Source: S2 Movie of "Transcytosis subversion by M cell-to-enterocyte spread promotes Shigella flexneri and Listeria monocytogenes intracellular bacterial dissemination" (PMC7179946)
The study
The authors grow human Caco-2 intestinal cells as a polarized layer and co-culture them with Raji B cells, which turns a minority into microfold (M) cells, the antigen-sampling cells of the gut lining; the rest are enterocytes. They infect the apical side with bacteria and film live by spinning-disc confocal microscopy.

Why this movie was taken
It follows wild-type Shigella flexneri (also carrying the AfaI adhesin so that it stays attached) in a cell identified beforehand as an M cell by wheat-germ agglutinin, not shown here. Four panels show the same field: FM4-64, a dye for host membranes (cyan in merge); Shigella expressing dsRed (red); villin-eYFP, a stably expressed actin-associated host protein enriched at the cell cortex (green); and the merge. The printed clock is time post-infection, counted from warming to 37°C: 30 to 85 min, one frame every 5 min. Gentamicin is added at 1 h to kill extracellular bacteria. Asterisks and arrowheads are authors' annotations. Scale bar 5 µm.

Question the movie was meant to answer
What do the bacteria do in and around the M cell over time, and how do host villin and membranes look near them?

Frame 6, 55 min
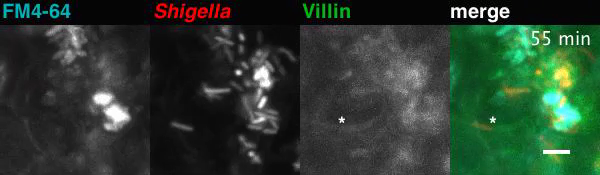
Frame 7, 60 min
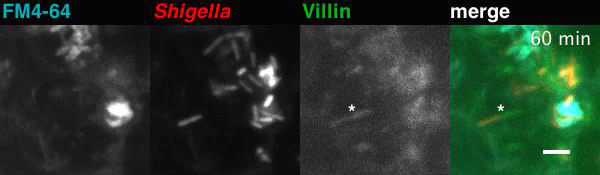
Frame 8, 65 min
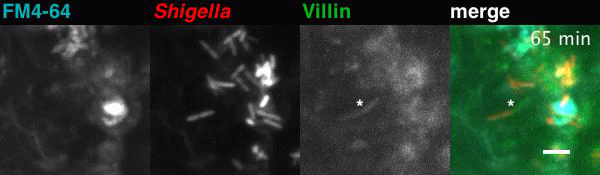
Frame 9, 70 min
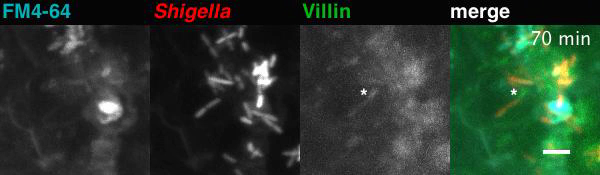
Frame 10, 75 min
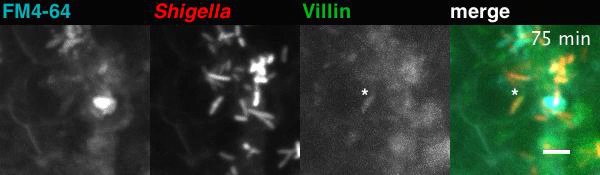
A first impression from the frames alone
A bacterium with a visible actin tail is displaced tail-first, away from the border it had reached. Seen: after its front touched the likely border FM4-64 line at 55-60 min, the rod moved back toward the main cluster by about 5 µm in total over two intervals (about 3 then 2 µm), with the villin strand moving with it and shortening. The FM4-64 line was never pushed out. Known: IcsA-driven assembly pushes bacteria away from their tails, and in HT-29 cells collapsing protrusions can return bacteria. Inference: because no protrusion was seen and the retreat lasted 10 min, the tail may be tethered to a contractile or flowing cortical network that reels the bacterium inward, or cytoplasm may be flowing. A failed border encounter followed by retrieval could delay spread from M cells.

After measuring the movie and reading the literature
Shigella backs tail-first away from cell edge
In one filmed case, a Shigella bacterium that had reached the edge of an M cell went about 5 µm backwards with its actin tail still behind it, starting within five minutes of the time set for a medium change, and later divided.

What caused this event could not be tested: there is no actin or myosin perturbation, passive tracer, fast imaging or undisturbed control, and it is one bacterium in one movie. S1 Movie lacks a tail marker.

Actin-propelled Shigella normally moves away from its tail. Here 1 of 1 trackable tailed bacterium does the opposite. It crossed the M cell leftwards at 45-55 min and its front lay on the FM4-64 border within error at 55 and 60 min. Over the next two intervals it moved back 4.5 µm in the image, or 4.5-5.6 µm depending on the local reference, while the field drifted the other way. Both poles moved, so growth alone fails. Villin was significantly stronger behind the inward pole than ahead of the outward pole in 3 of 3 retreat frames, but not at 50, 55 or 75 min. Most surrounding patches moved no more than about 3 px while the rod moved 15-18 and the tail 13-14, against drift or large-scale flow.

A membrane-sleeve test detects the protruding rod at 80 min (95% of border contrast, double peak) and finds almost none at 60-70 min (6-9%). Contrast at 55 min was too low to exclude one then, and a broad peak surrounds the object at 75 min. Collapse of an earlier protrusion therefore remains the main rival.

The first reader missed two things. The bacterium was elongating, 3.9 to 6.0 µm, and two short rods are present at 80 min, so the rod that later protrudes is probably a daughter (inference). Also, the Methods place a change to gentamicin plus FM4-64 medium at 1 h, and the field jumps at 55-60 min. The retreat may have been provoked.

Best reading: a failed border encounter in which pushing weakened, the tail shortened and rod plus tail remnant recoiled or were drawn inward. Contractile reeling is one untested version; the far tail also moved, so no anchor is shown.

Fig 3C shows this field at 55 and 80 min, with the rod inside the cell and then a rod in a protrusion, and skips the reversal. Figs 2, S4 and S6 do not show it. The nearest opened paper reports 13 of 60 wild-type Shigella protrusions collapsing and returning bacteria in HT-29 cells; Listeria ricochet in MDCK is cited in a check. What remains new is a single tail-first withdrawal in an M cell with no sleeve seen during the retreat, a new case of a known kind.

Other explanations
1. Protrusion collapse before 60 min, between frames or out of plane (20%). For: 13 of 60 wild-type protrusions collapsed and returned bacteria in HT-29; the tip lay on the border at 55-60 min; dye contrast at 55 min was too low to exclude a sleeve; a broad FM4-64 peak surrounds the object at 75 min. Against: no sleeve at 60-70 min by a test that detects the 80 min protrusion; Fig 3C draws the rod inside the outline at 55 min.
2. Forward loop between frames (10%). For: 5 min gaps and an outbound step near 8 µm in 5 min. Against: tail on the inward pole in 3 of 3 frames, smooth axis and position.
3. Bulk cytoplasmic motion or pushing by the large dark round body, probably the nucleus (10%). For: the rod lies near its edge. Against: surrounding patches barely moved. Not excluded close to the rod.
4. Drift, z-plane selection or identity swap (5%). For: field jump at 60 min; Fig 2C uses different z-planes. Against: field drift at 60-70 min is opposite to the rod; continuous growth.
5. Growth alone: rejected because the front pole retreated.

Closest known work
Nearest opened: PMC4236203, wild-type Shigella in HT-29, 13/60 protrusions collapsed and returned bacteria to the primary cell. Same: border encounter, then return. Differs: membrane protrusion visible, no tail polarity reported in the passages read, not M cells.
PMC12165337 (opened): 23% of protrusion-forming bacteria retracted in mock-treated cells. Same differences.
PMC8853559 (opened): protrusion collapse, predominant in ipgD mutant.
PMC6363384 (opened): cites Robbins et al. 1999 (original not opened) for Listeria ricocheting off MDCK borders; no tail-first motion stated.
PMC3728924 (opened): junctional tension opposes Listeria spread.
PMC4786538 (opened) and PMC12421892 (opened): no matching event in passages read.
What is left as new: one example of tail-first withdrawal, without a visible sleeve during 60-70 min, in an M cell. Ten searches over titles and abstracts found no match; that is weak evidence of absence.

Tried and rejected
Drift as cause: field motion is opposite to the rod. Bulk field flow: patch tracking. Tail switched to the front pole: not seen at 60-70 min. Growth alone: both poles moved. Sleeve on the retreating rod at 60-70 min: not found by a transverse profile that finds the 80 min sleeve; the earlier on-rod FM4-64 excess was a poor test, since it also missed that sleeve (11.2 against ring SD 21). Rod crossing a faint FM4-64 line that appears later: alignment at 55-60 min too weak to decide.

